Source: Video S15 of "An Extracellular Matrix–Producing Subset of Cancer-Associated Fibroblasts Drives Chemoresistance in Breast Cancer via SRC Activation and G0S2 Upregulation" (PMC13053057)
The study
The authors grow primary human fibroblasts (ECM-myCAFs, an extracellular matrix-producing myofibroblast type isolated from untreated breast tumours) with or without breast cancer cell lines in 3D collagen I gels inside microfluidic "tumour-on-chip" devices, add chemotherapy drugs, and film the cells live.

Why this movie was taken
It is part of a set looking at the fibroblasts themselves, from different patients, with and without drug. Here fibroblasts from one donor (patient #2) are cultured alone, with no cancer cells, in medium containing 2 µM doxorubicin. Grey is transmitted light, showing the unstained fibroblasts. Green is the CellEvent Caspase-3/7 reagent, which reports apoptosis: cells turning green are scored as apoptotic. Single panel, 5x objective. The printed clock runs from 0.0 h (acquisition start) to 72.0 h over 73 frames, about 1 h per frame. Scale bar 100 µm.

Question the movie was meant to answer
How do this donor's fibroblasts behave during 72 h in doxorubicin, in shape, movement and caspase signal, and if anything changes, when and in which cells?

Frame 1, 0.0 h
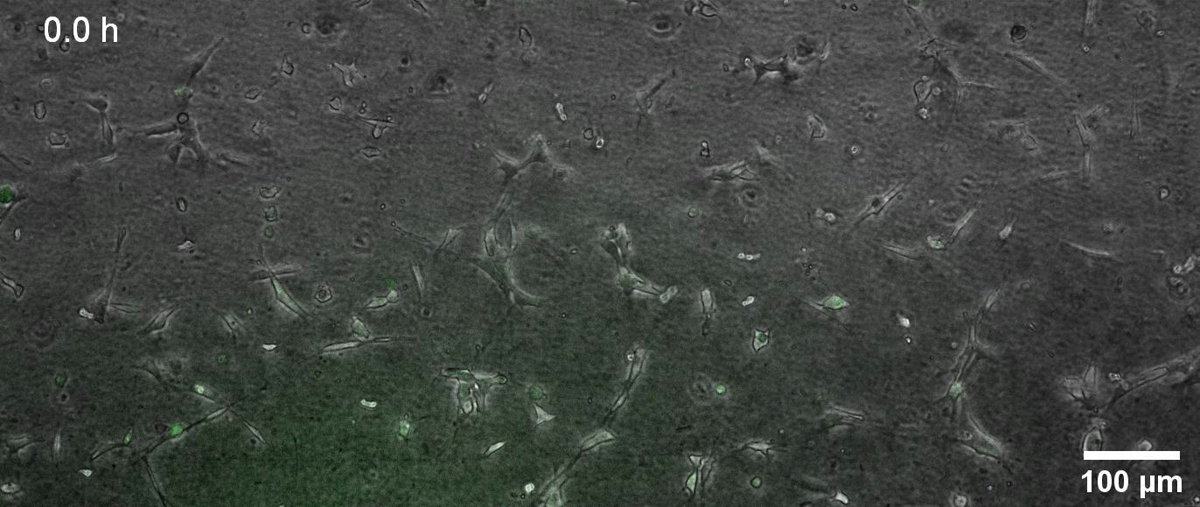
These are myofibroblastic fibroblasts from a breast tumour, embedded alone in collagen I. Such cells normally grip collagen through integrins, pull on it with actomyosin stress fibres, and crawl by extending and retracting long protrusions. Doxorubicin intercalates into DNA and traps topoisomerase II, causing double-strand breaks. In other fibroblasts, which often cycle slowly, this damage may lead to p53-driven arrest or senescence rather than prompt death, so the experiment asks whether this donor's cells keep moving, stall, or activate executioner caspases. The reporter is a caspase-3/7 substrate linked to a DNA dye: cleavage frees the dye to light up the nucleus.

At the start of filming most cells look adherent and polarised. Many are spindle-shaped or stellate with thin processes, and several touch end to end in strands, so they have already engaged the matrix. Smaller compact or rounded bodies lie among them, which could be poorly spread cells, cells seen end-on or dead cells. Caspase signal is faint and confined to a minority, including a few rounded cells and some still elongated ones. A few of these may be cells stressed by isolation or embedding, but weak signal in a spread cell could equally be autofluorescence or unreacted probe. The diffuse haze at one side of the gel is background rather than cellular caspase activity; untreated fibroblasts from another donor start with a similar haze, so it does not report the drug. Movement cannot yet be judged.

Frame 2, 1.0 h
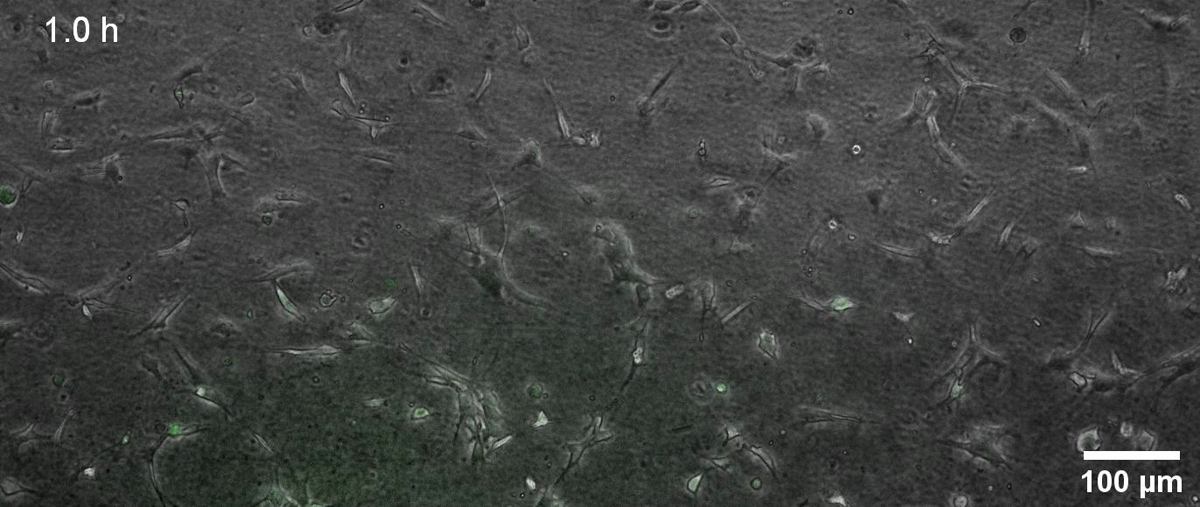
The fibroblasts are actively crawling and reshaping within the first hour, so 2 µM doxorubicin has not visibly stalled protrusion or contractility. Many small compact bodies have given way to spindles and branched cells with fine processes. This suggests that many were live, poorly spread cells rather than dead ones, although some may have moved in or out of focus. In the lower centre of the gel, a compact cluster has become a splayed bundle with processes reaching tens of micrometres farther, while a neighbouring elongated strand has thinned and carries small rounded bodies. Such rapid change fits integrin-based grip and actomyosin pulling, using machinery already in place; transcription-dependent damage responses would probably take longer to show.

Caspase signal remains in a minority, mostly the same cells as at the start, with no clear new wave. One positive cell near the cluster has become more compact, as expected in apoptosis, while its neighbours keep remodelling.

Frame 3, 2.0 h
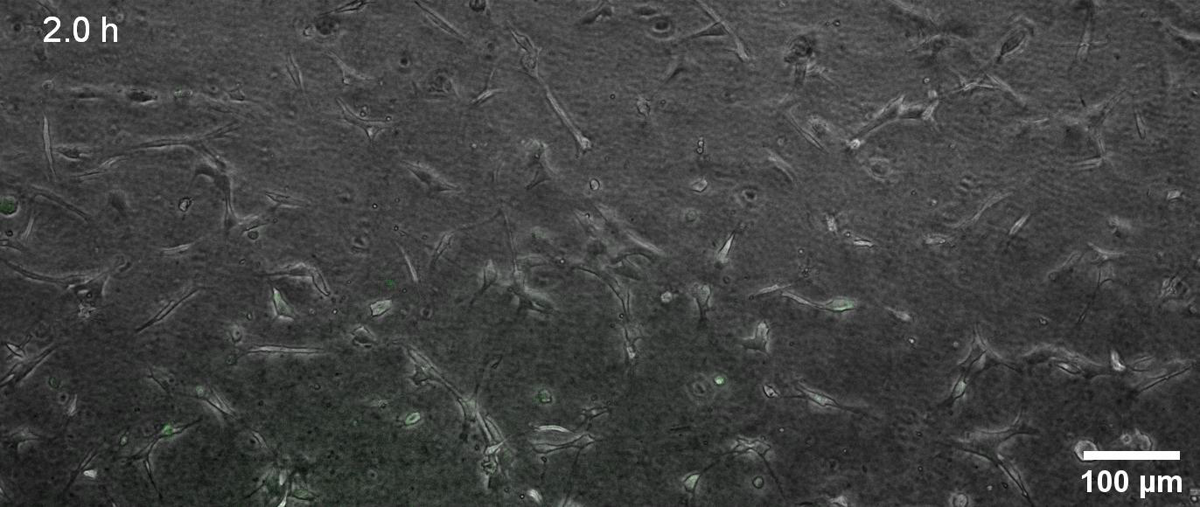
The fibroblasts are still probing and pulling on the collagen, making and losing contacts within an hour, so doxorubicin has not visibly blocked movement. Near the centre, the long thin process below the strand of small bright bodies has disappeared, leaving a gap to the cells beneath, while a fine process now arches away from the strand's upper end. This fits one adhesion releasing and its process retracting as actin-driven protrusion continues elsewhere, although part of the process could have left focus. Other fibroblasts have lengthened into spindles, and several on the upper right now form a more continuous strand.

A small rod-shaped cell beside the central strand has rounded up without caspase signal. It may have detached, or be preparing to divide; rounding alone does not mean death. Caspase-positive cells remain few and mostly the same. One rounded positive cell looks more irregular and condensed, consistent with apoptosis continuing, but no new wave of caspase activation has begun.

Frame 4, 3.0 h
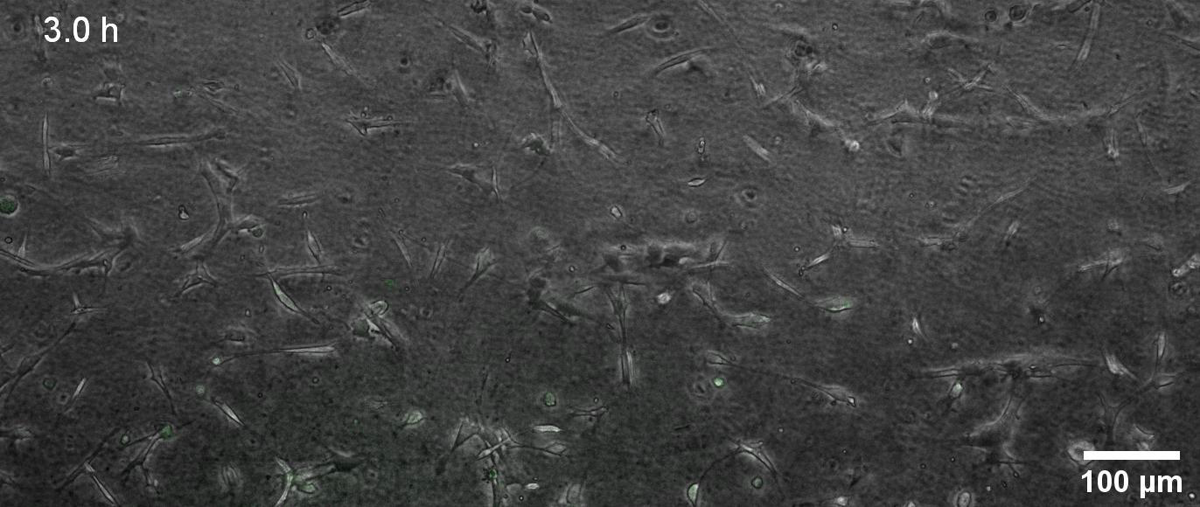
The fibroblasts keep contracting and rearranging as linked groups, so three hours of doxorubicin has not visibly weakened adhesion or actomyosin pulling. In the lower centre, the long diagonal strand has lost its upper part and its cells now lie in a short, splayed cluster at its lower end, probably because the upper adhesions let go and tension drew the cells together. Just above, the curved strand has straightened into a taut column joined to a denser, darker band of cells. Strands on the right side have also become straighter, as expected if cells pull on one another or on shared collagen fibres. Some cells may simply have changed depth.

Caspase signal shows no wave, but one small dark-edged body within the lower-centre cluster now carries weak signal that was not there an hour ago, a possible first new death. The older compact positives barely move, while a faintly positive cell left of centre has lengthened into a spindle and its signal is weakening as the background haze clears. Faint signal alone therefore does not mark a dying cell here; autofluorescence or unreacted probe is likelier than caspase activity, and untreated fibroblasts from another donor begin with a similar haze, so doxorubicin's own fluorescence need not be involved.

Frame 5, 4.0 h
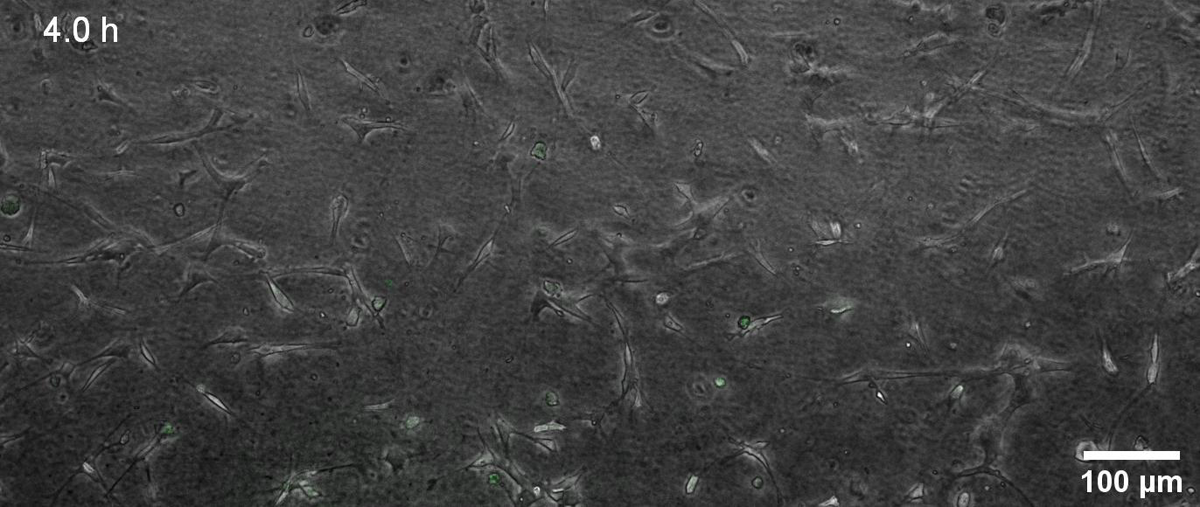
Apoptosis may now be starting in a few more cells, while most fibroblasts keep crawling. Three scattered rounded bodies carry caspase-3/7 signal where there was little or none an hour ago: one beside the left-of-centre cluster, one beside a spindle right of centre, and one in the upper middle. The small body in the lower-centre cluster, weakly labelled at 3 h, is brighter. Rounding with reporter signal fits executioner caspases cutting cytoskeletal and adhesion proteins. Doxorubicin could be the cause, but four cells at 4 h are not a wave, and stress from embedding or cells shifting in depth remain possible. Elsewhere, some signals have faded, so single-frame positives need confirming.

Their neighbours remain mechanically active. The left-of-centre cluster has opened, and one elongated cell now joins a horizontal fibroblast in an arch. The dense central band has dispersed into branched cells, probably as contacts released. The faintly positive spindle has lost its long lower tail and looks shorter, which fits ordinary tail retraction as much as injury.

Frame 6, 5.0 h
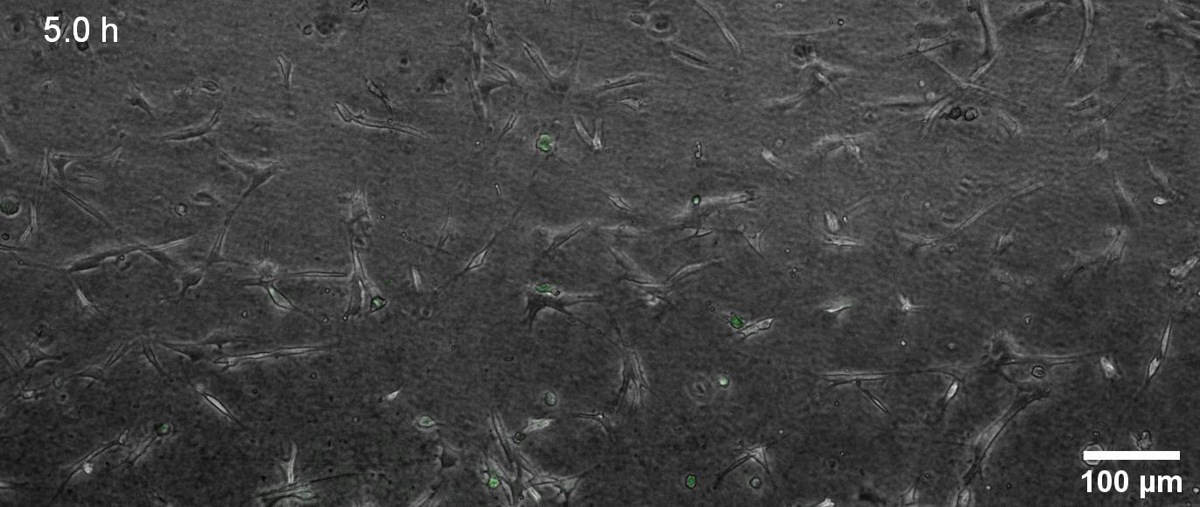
Apoptosis is now more convincing in a small minority. The three rounded cells that gained caspase-3/7 signal at 4 h are all still positive, and the one beside the left-of-centre cluster has become darker-edged and more condensed, so at least these were not single-frame flicker. The body in the lower-centre cluster has brightened for a third hour. Signal also appears in three other places: on a cell in the central cluster, on a small body against a spindle above it, and in a rounded body near the lower centre. These still need confirming, and scattered cases do not yet make a wave or prove a doxorubicin effect.

Most fibroblasts keep remodelling the gel. Beside the condensing cell, its neighbours have spread into a tall branched strand still joined to the horizontal fibroblast, and the unlabelled rounded body there is gone, possibly respread. The faintly positive spindle has sent out a fine lower process again, supporting ordinary tail retraction rather than injury at 4 h. Two adjoining, dark-edged rounded bodies at upper right are unlabelled; small blebs at their edge suggest cells beginning to die at least as much as a division, and no mitotic rounding was seen before.

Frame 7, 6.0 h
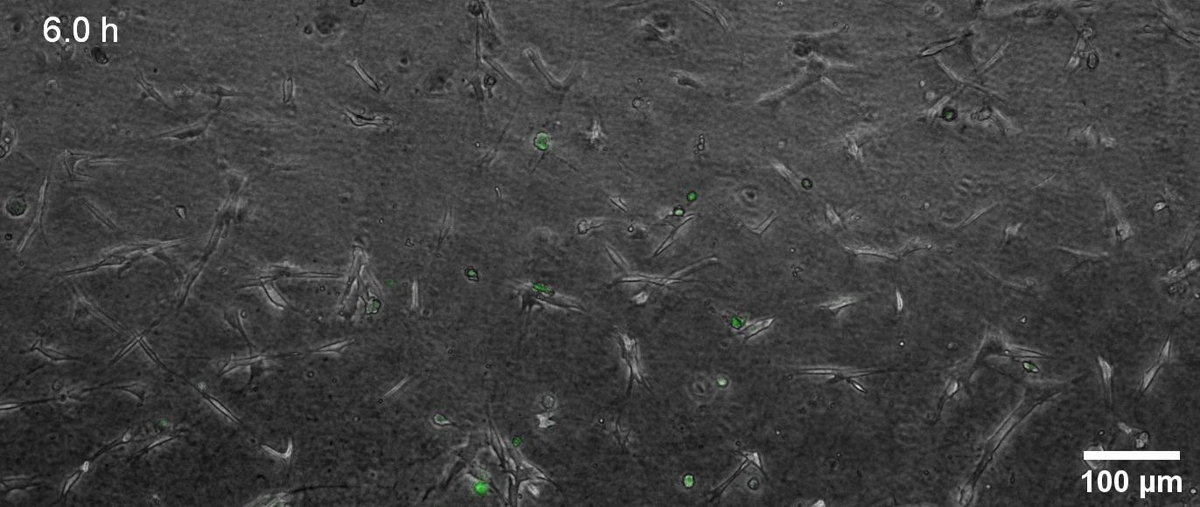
Apoptosis is now firmer but still affects only a small minority. The rounded cells that gained caspase-3/7 signal at 4 h, and the three positives awaiting confirmation from 5 h, all remain positive. Left of centre, an elongated spindle has gone and a rounded positive body lies where its lower end was. If this is the same cell, it retracted and activated caspases within about an hour. At upper right, one of the two dark-edged bodies that were unlabelled at 5 h has gained signal, so at least that one was a dying cell rather than a daughter of a healthy division. Signal also newly appears beside the small positive body in the upper centre and in a cell at lower right. These scattered additions suggest a trickle; without an untreated comparison, doxorubicin cannot be named the cause.

Most fibroblasts stay mechanically competent. On the left, a branched cell has straightened into a long strand, and crossing cells now send a process to a spindle below, while a long horizontal strand has parted in two, probably as a contact released. The faint signal in the spindle hanging beneath the horizontal fibroblast has nearly gone, and that cell remains spread.

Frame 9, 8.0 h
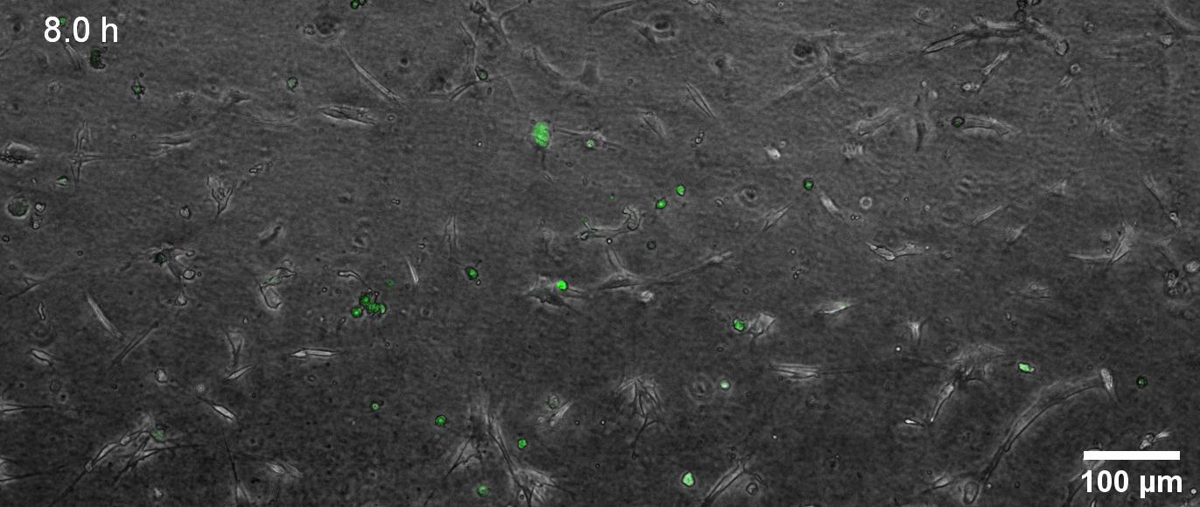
Apoptosis is accelerating, and the earlier "trickle" now looks like the start of a wave, strongest in the left half of the gel. At far lower right one fibroblast appears to show the sequence: a long spindle at 6 h, a rounded body without signal at 7 h, and a smaller, dark-edged, caspase-positive body at 8 h. Here detachment and rounding precede detectable caspase signal, so some unlabelled rounded cells are probably already committed to death. Left of centre, the tall branched strand gained a second positive body by 7 h and by 8 h had collapsed into a clump of positive bodies, consistent with blebbing and fragmentation. Nearby long fibroblasts have also broken down into short or rounded remnants, some still unlabelled.

Others survive: the large lower-right fibroblast remains extended and now reaches the spindle beside it. Doxorubicin-induced damage signalling could explain this timing, but lost matrix grip or culture stress remains possible without an untreated comparison.

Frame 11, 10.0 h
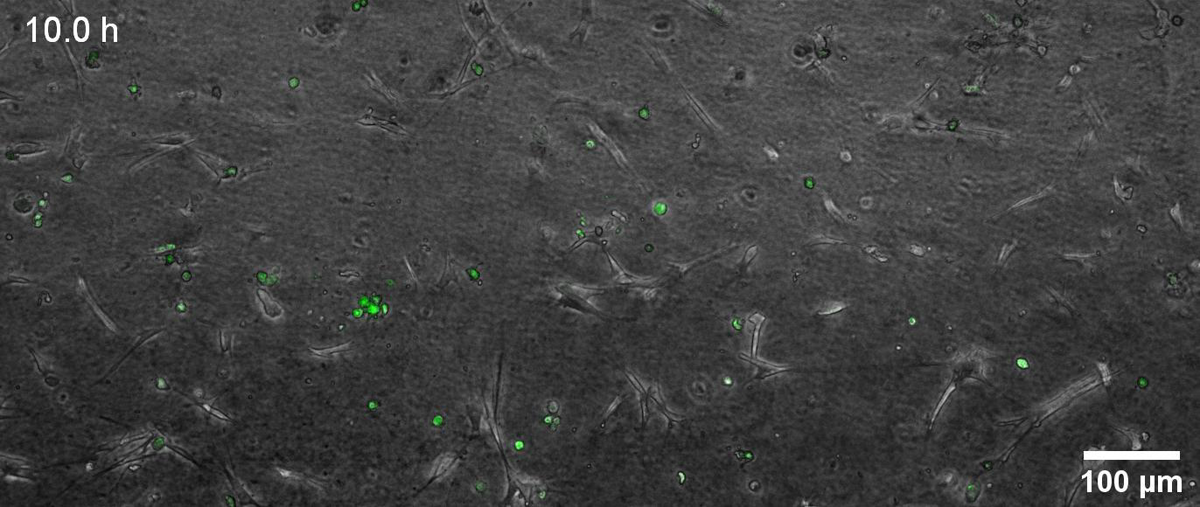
Apoptosis keeps spreading and is no longer mainly on the left, with roughly as many cells becoming positive in these two hours as in all the hours before, and with shape loss again preceding reporter signal. At upper right, a thick fibroblast strand collapsed into a ragged cluster by 9 h, largely without signal, and weak caspase signal appears there only at 10 h. In the lower centre, a spindle shrinks into small compact bodies that are weakly positive at 9 h and brighter at 10 h. An elongated central cell, faintly positive at one tip, broke into several small bodies, some positive, consistent with apoptotic fragmentation.

Two strong signals near the centre nearly vanished by 9 h, so counting positives at one time will miss some deaths. Dye may leak as dying cells lose integrity, or bodies may drift out of focus; the spread cell beneath one survives.

The culture as a whole is slowing: hour-to-hour rearrangement is now roughly half of its level at 2 h. Survivors still make contacts: right of centre, a fibroblast beside a shrinking positive body extended a process to the branched cell below. Doxorubicin damage could explain this staggered response, with cells probably reaching their death threshold at different times.

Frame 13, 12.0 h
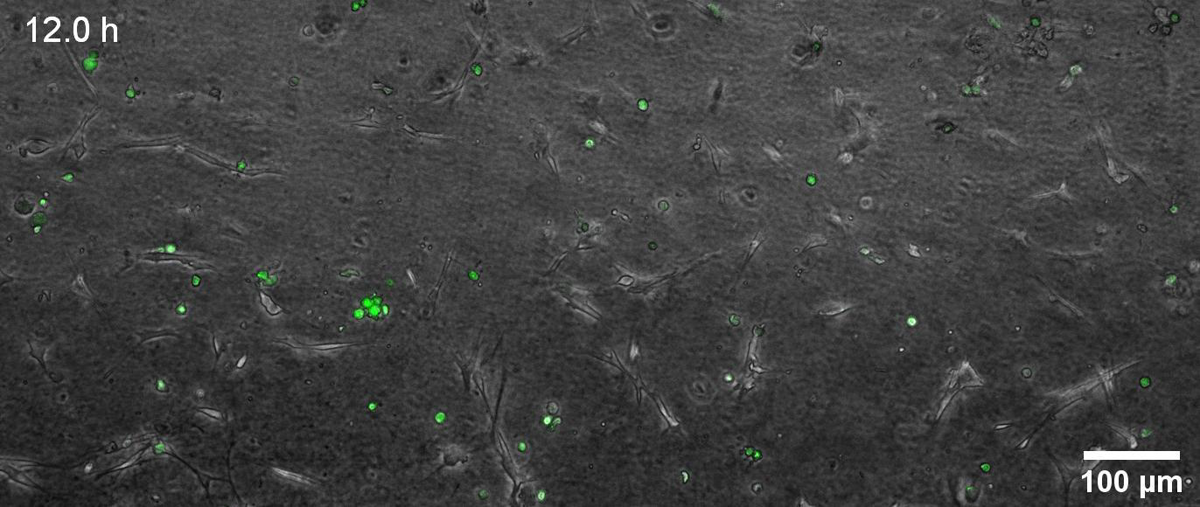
Apoptosis continues cell by cell, with new deaths partly offset by older bodies losing signal. Right of centre, the tall fibroblast that had reached the branched cell below is still smooth and extended at 11 h. By 12 h both are jagged, and a dark body with faint caspase signal sits at the tall cell's tip, consistent with adhesions and cytoskeleton failing as executioner caspases switch on. At upper right, the long strand that ran past an already positive dark body withdraws to either side by 12 h and leaves that body alone, so this is living cells retracting from a dead neighbour rather than a new death. In the central network, a cell contracts to a compact unlabelled oval and its upper link is lost; whether it is dying is still open.

Two bright round bodies, near the centre and above the large lower-right fibroblast, fade to pale outlines almost in place. This favours dye loss, probably through leaky membranes, over focus drift.

Survivors still pull and elongate: the left horizontal fibroblasts form a longer strand, and lower-centre cells realign into a diagonal one.

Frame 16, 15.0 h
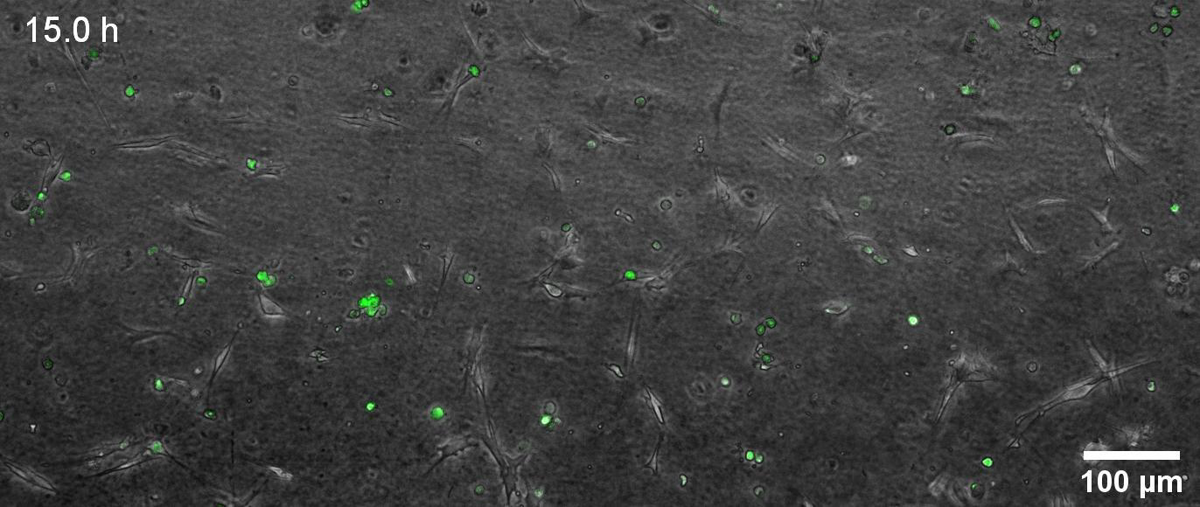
Apoptosis keeps advancing through single cells, and two uncertain fates are now settled. In the central network, the compact oval that was unlabelled at 12 h is caspase-positive by 13 h and brighter at 14 to 15 h, so its rounding was an early step of death. Right of centre, the jagged tall fibroblast breaks up over the same hours into separate dark bodies, several of them positive, as expected when caspases dismantle the cytoskeleton.

More cells may be following. The lower-centre diagonal strand is still continuous at 13 h, pulls its upper end into a bulb by 14 h, and has parted into short pieces by 15 h without signal. This could be contacts releasing or the shape loss that has preceded caspase signal elsewhere. Left of the new positive cell, a spindle has become a smooth unlabelled oval, much like that cell before it died.

Beside the parting strand, a short spindle lengthens severalfold, so some fibroblasts can still spread after 15 h in doxorubicin.

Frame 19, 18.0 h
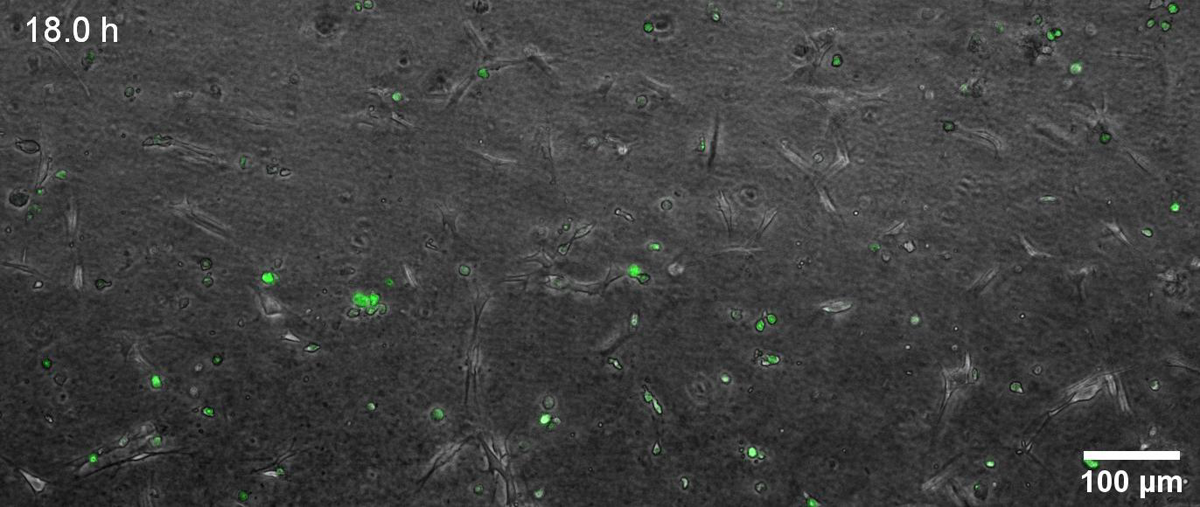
Apoptosis keeps claiming single fibroblasts, and the lower-centre strand that parted without signal at 15 h now proves to have been dying: its pieces carry caspase-3/7 signal by 17 h and stay positive. The spindle that had lengthened beside it has gone by 17 h, leaving a short body that is positive at 18 h, so its late spreading did not predict survival. At lower right, the fan-shaped cell stays broad through 17 h, then shrinks within an hour as a positive oval appears at its edge and a dark positive body nearby.

Respreading after rounding is seen but looks unsafe too. The smooth central oval suspected of dying at 15 h spreads again at 16 h and joins a long horizontal strand by 17 h, though a neighbour may have moved over it. By 18 h the end of the strand where the oval lay is rounding again and carries weak caspase signal. The large lower-right fibroblast remains extended while its crossing neighbours rearrange, so survivors still exert traction, although rearrangement across the gel has fallen to about a quarter of its early level. Uneven DNA damage or survival signalling could explain these different fates.

